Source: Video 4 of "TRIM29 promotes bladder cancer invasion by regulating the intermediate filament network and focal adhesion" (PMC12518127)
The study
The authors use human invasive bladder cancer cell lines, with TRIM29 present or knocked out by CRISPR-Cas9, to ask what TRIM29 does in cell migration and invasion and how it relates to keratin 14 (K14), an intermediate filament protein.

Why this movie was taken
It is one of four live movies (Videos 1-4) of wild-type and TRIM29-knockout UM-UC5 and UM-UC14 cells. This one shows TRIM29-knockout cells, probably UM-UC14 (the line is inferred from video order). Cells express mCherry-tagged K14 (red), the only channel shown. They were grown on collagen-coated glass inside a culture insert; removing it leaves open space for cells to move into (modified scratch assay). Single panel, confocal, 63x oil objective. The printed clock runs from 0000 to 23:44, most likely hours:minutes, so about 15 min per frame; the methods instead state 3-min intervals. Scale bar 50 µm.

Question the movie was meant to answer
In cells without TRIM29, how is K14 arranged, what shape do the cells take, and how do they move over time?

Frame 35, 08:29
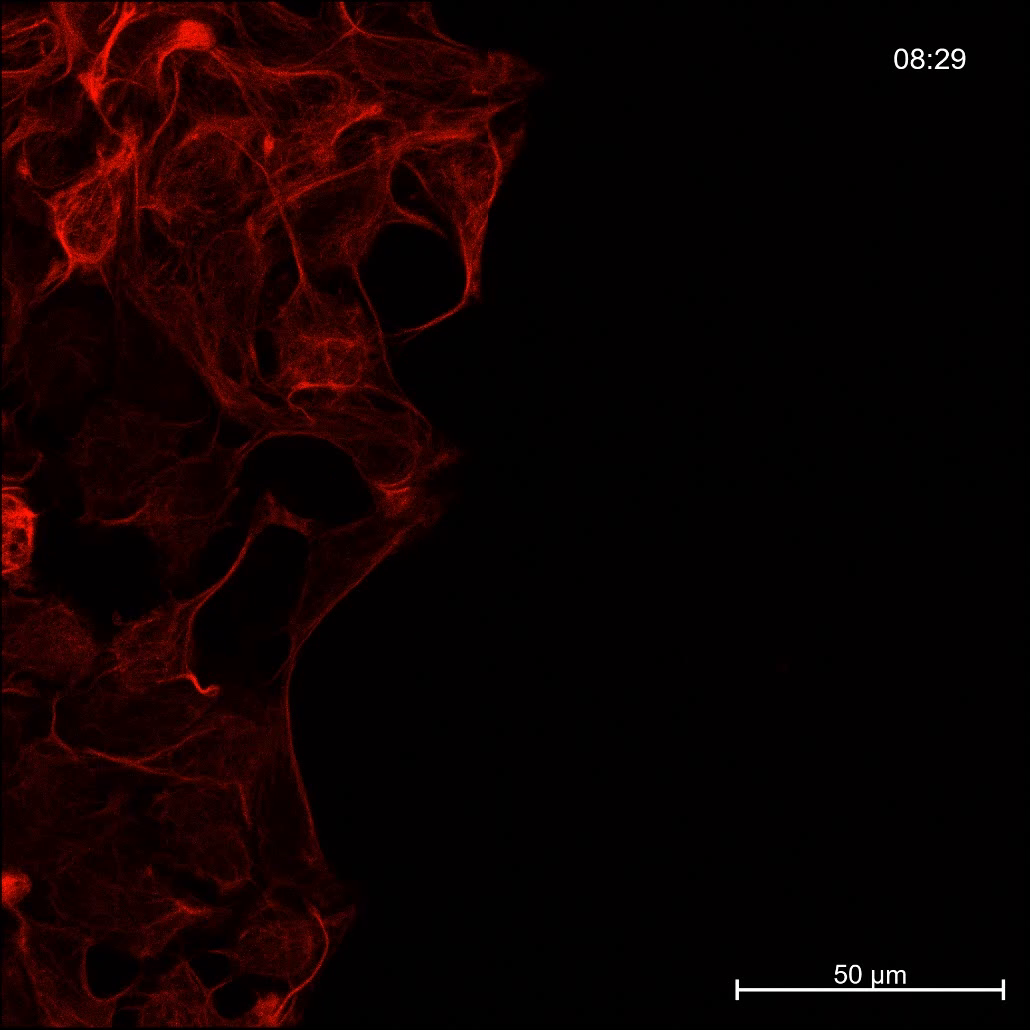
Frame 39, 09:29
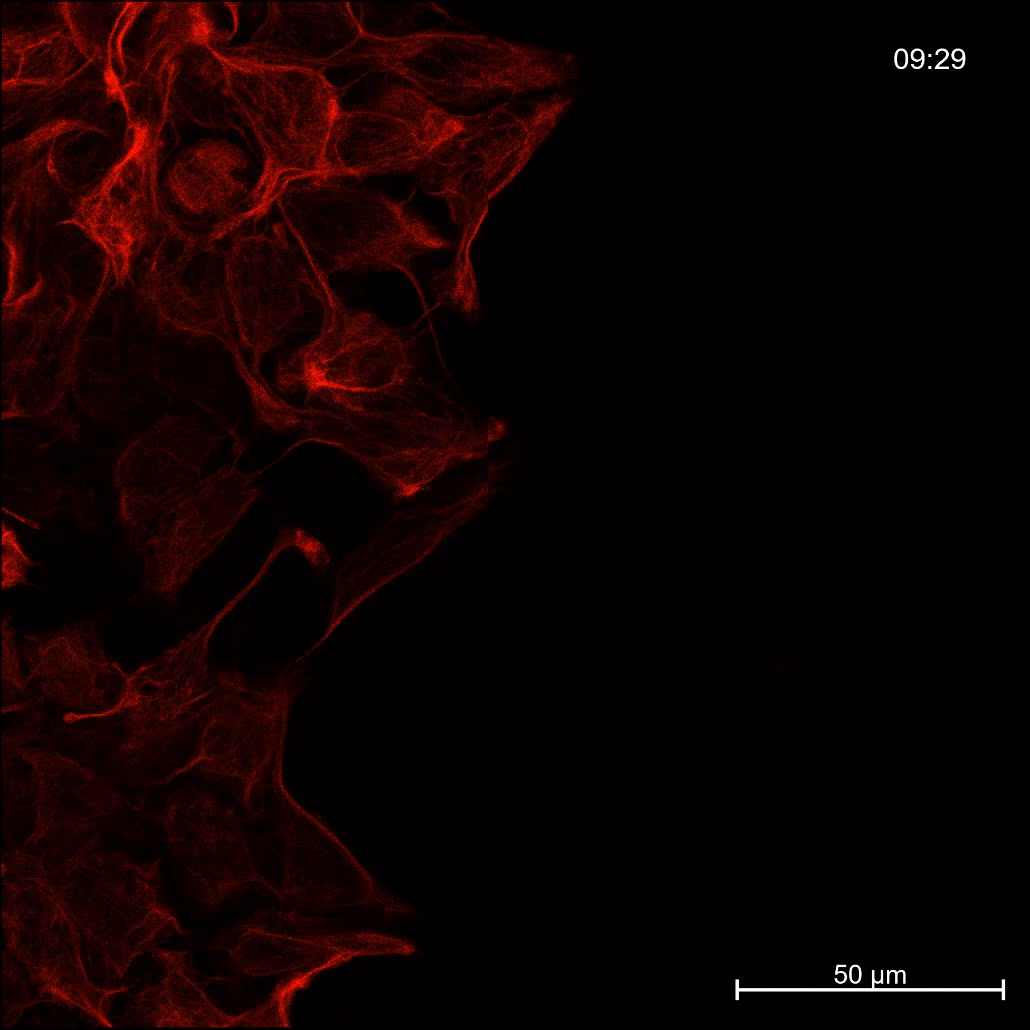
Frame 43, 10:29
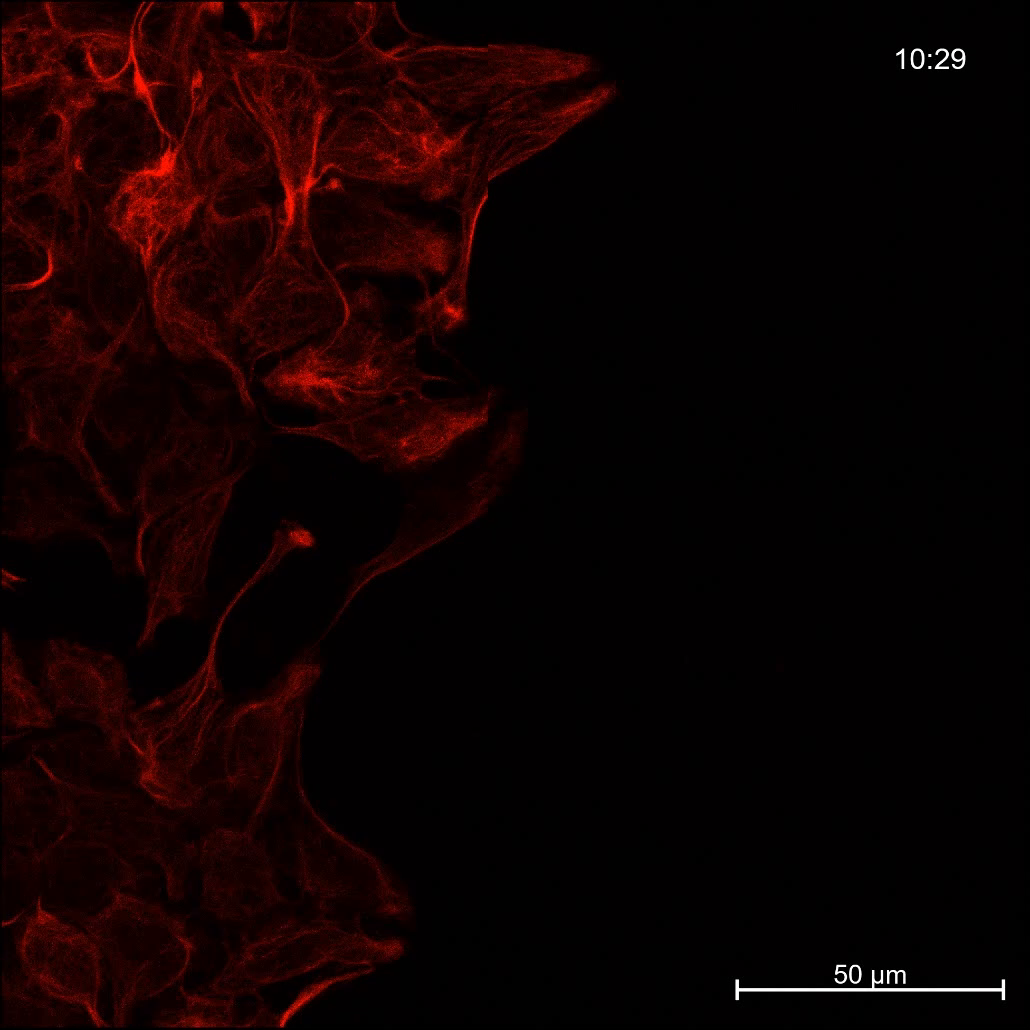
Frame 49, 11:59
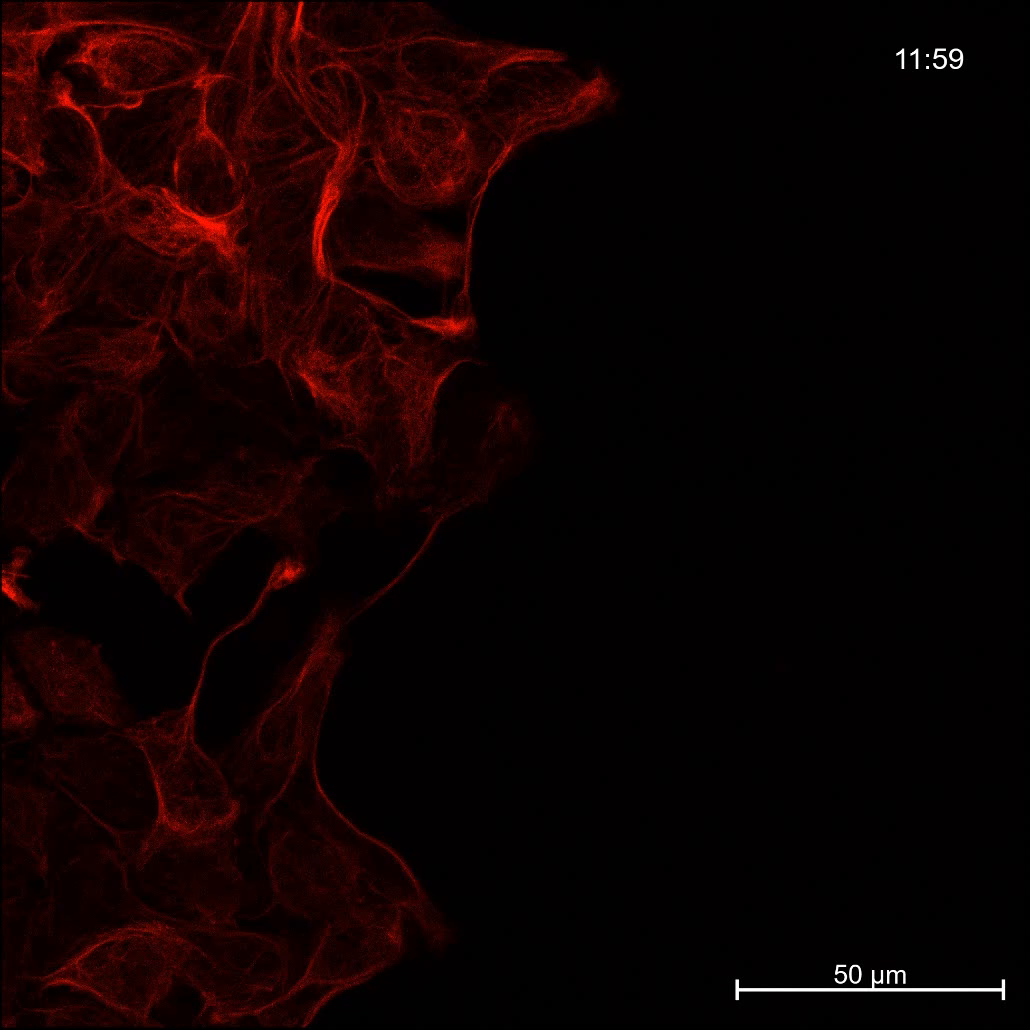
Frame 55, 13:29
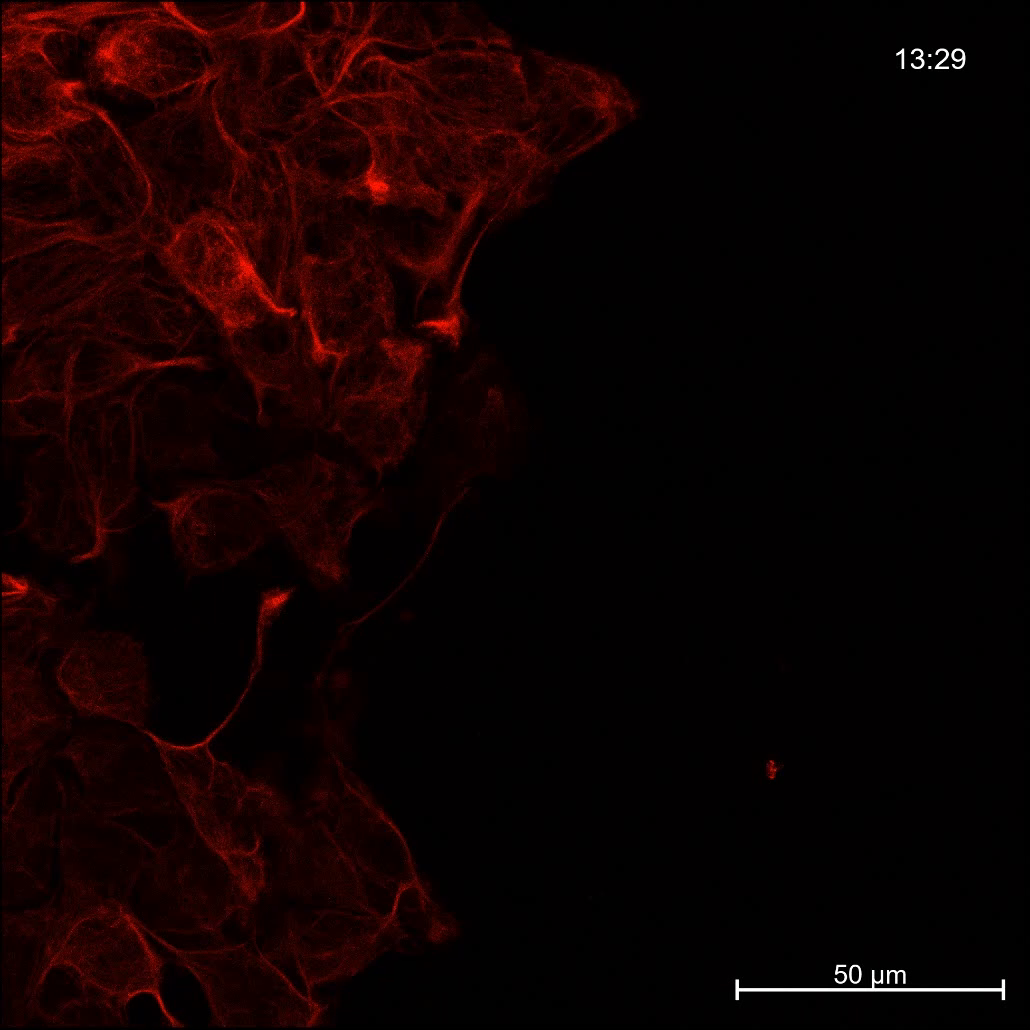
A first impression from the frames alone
Bulb-tipped K14 process survives about 15 h without a lasting partner, and its bulb travels. Seen: the inland cell that crossed the break sends out a K14 process. From about 08:59 it ends in a dense bulb on a thin stalk, still there at 23:44, when it is nearly 50 µm long. Other freed K14 processes here recoil within 15-60 min. The bulb moves slowly, by tens of µm overall, roughly with its cell's base, which argues against a passive tail end fixed to collagen. The bulb turns from round to spindle-shaped as the stalk straightens. Inference: it could be a stalled or exploring protrusion stabilised by keratin, a suspended remnant of a lost contact, or an adhesive terminal that slides. Its lifetime and mobility are not explained by the background.

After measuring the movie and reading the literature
A club-ended keratin strand that outlasts its partners
One bladder cancer cell kept a thin, club-tipped strand of keratin for about 15 hours while the tip was at times beside neighbouring cells and at times alone, and a similar, shorter-lived strand was seen once in cells that still have TRIM29.

Nothing here tests the mechanism: the movie has one K14 channel, no membrane, junction or adhesion marker and no depth. The one indirect test of coupling gave a mixed result.

What is seen is one bulb in one knockout field. A cell that crossed the break has a K14 process reaching an edge cell by frame 30; its tip thickens, then separates at about frame 41. The bulb was followed in all 59 frames from 38 to 96, 14.5 h, on a stalk 27-47 µm long. It is not debris.

Three parts of the first reading need narrowing. The bulb is not partnerless for 15 h: it is close to the edge cell at 38-40, free at 41-45, at or near an upper cell at 48-64, free at 65-74, then near a second fibre to the end. Its longest clear isolation is about 2.5 h. It does not simply travel with its base, which moves about 47 µm against 29, so the stalk stretches; some movement is drift of the sheet. Of three other freed ends, two withdrew within about an hour and a quarter, while one kept its tip for about 3 h.

Late in the movie another cell's fibre lies ahead of the bulb, which draws out into a spindle. Their x steps correlate at 0.88 over 12 intervals, above four controls. But y steps do not (0.28, below two controls), the same fibre further up gives -0.48, the alignment is off by 18-29 degrees, and a dark gap remains. Pulling between them is possible, not shown.

I favour, at about even odds, a bundled keratin end of a former cell contact, held out by keratin stiffness and renewed contact. The bulb's survival and movement while isolated speak for the main rival, a self-supporting process dragged by its own cell. A slipping collagen adhesion cannot be excluded.

A bulb does not require loss of TRIM29: wild-type UM-UC14 cells show one for about 4.5 h. The other two movies show a tapering tail and nothing in sampled frames, so bulbs appear in one of three.

The paper does not describe the feature and the opened figures do not mark it. Keratin-cored nanotubes are known in urothelial cells. What remains new is a live record of one K14 strand end outlasting its first partner for hours.

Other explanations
1. Free process held out by its own keratin and dragged by its cell (30%). For: survives gaps of about 1.25 and 2.5 h; the wild-type bulb moves with its cell. Against: does not by itself explain the late spindle shape.
2. Tip on collagen with a slipping adhesion, i.e. a rear tail (12%). For: bulb lags base and stalk stretches; the UM-UC5 tail resembles it. Against: no fixed position; began at a cell contact. Not excludable without z or paxillin.
3. Edge of a flat K14-poor cell (7%). Against: gap regions are at the same level as open space (about 2 of 255), while faint sheets of edge cells do show in the log view. A cell with no mCherry-K14 would be invisible.
4. Debris or artefact (1%). Against: continuous stalk, and no repeated frames apart from near-identical 1-2.

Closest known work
Nearest: PMC6244236 (opened, passages), tunnelling nanotubes of normal porcine and human invasive cancer urothelial cells, most with microtubules plus cytokeratin 7, the filaments forming a core. Same: keratin-cored thin strands of urothelial cells. Differs: fixed cells, K7, connected strands. Left as new: a live record of a K14 strand with a free bulb end for hours, in one cell.
PMC9806176 (opened, passages): T24 and normal urothelial nanotubes, some with cytokeratin only; authors propose keratin gives mechanical strength. Differs: intact bridges, a 1 h live recording, no partner change in the passages read.
Abstract only: PMC7477119 (cancer cells tethering to osteogenic cells, actin/cofilin-based); PMC7535935 (keratin stabilises and lengthens microridges); PMC7010626 (keratin enriched at new desmosomes).

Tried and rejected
Debris: rejected, stalk continuous. Stage drift: steps small; sheet drift explains part of the travel, not persistence. Flat K14-poor cell: not seen in log stretch, a fully unlabelled cell not excluded. Knockout-specific: not supported, since one bulb is in wild-type Video 3. End-to-end coupling to the second fibre: tested, mixed result (x 0.88; y 0.28; far fibre -0.48; 18-29 deg misaligned), so not claimed. Limits: hand-picked bases, display-compressed video, no second channel.

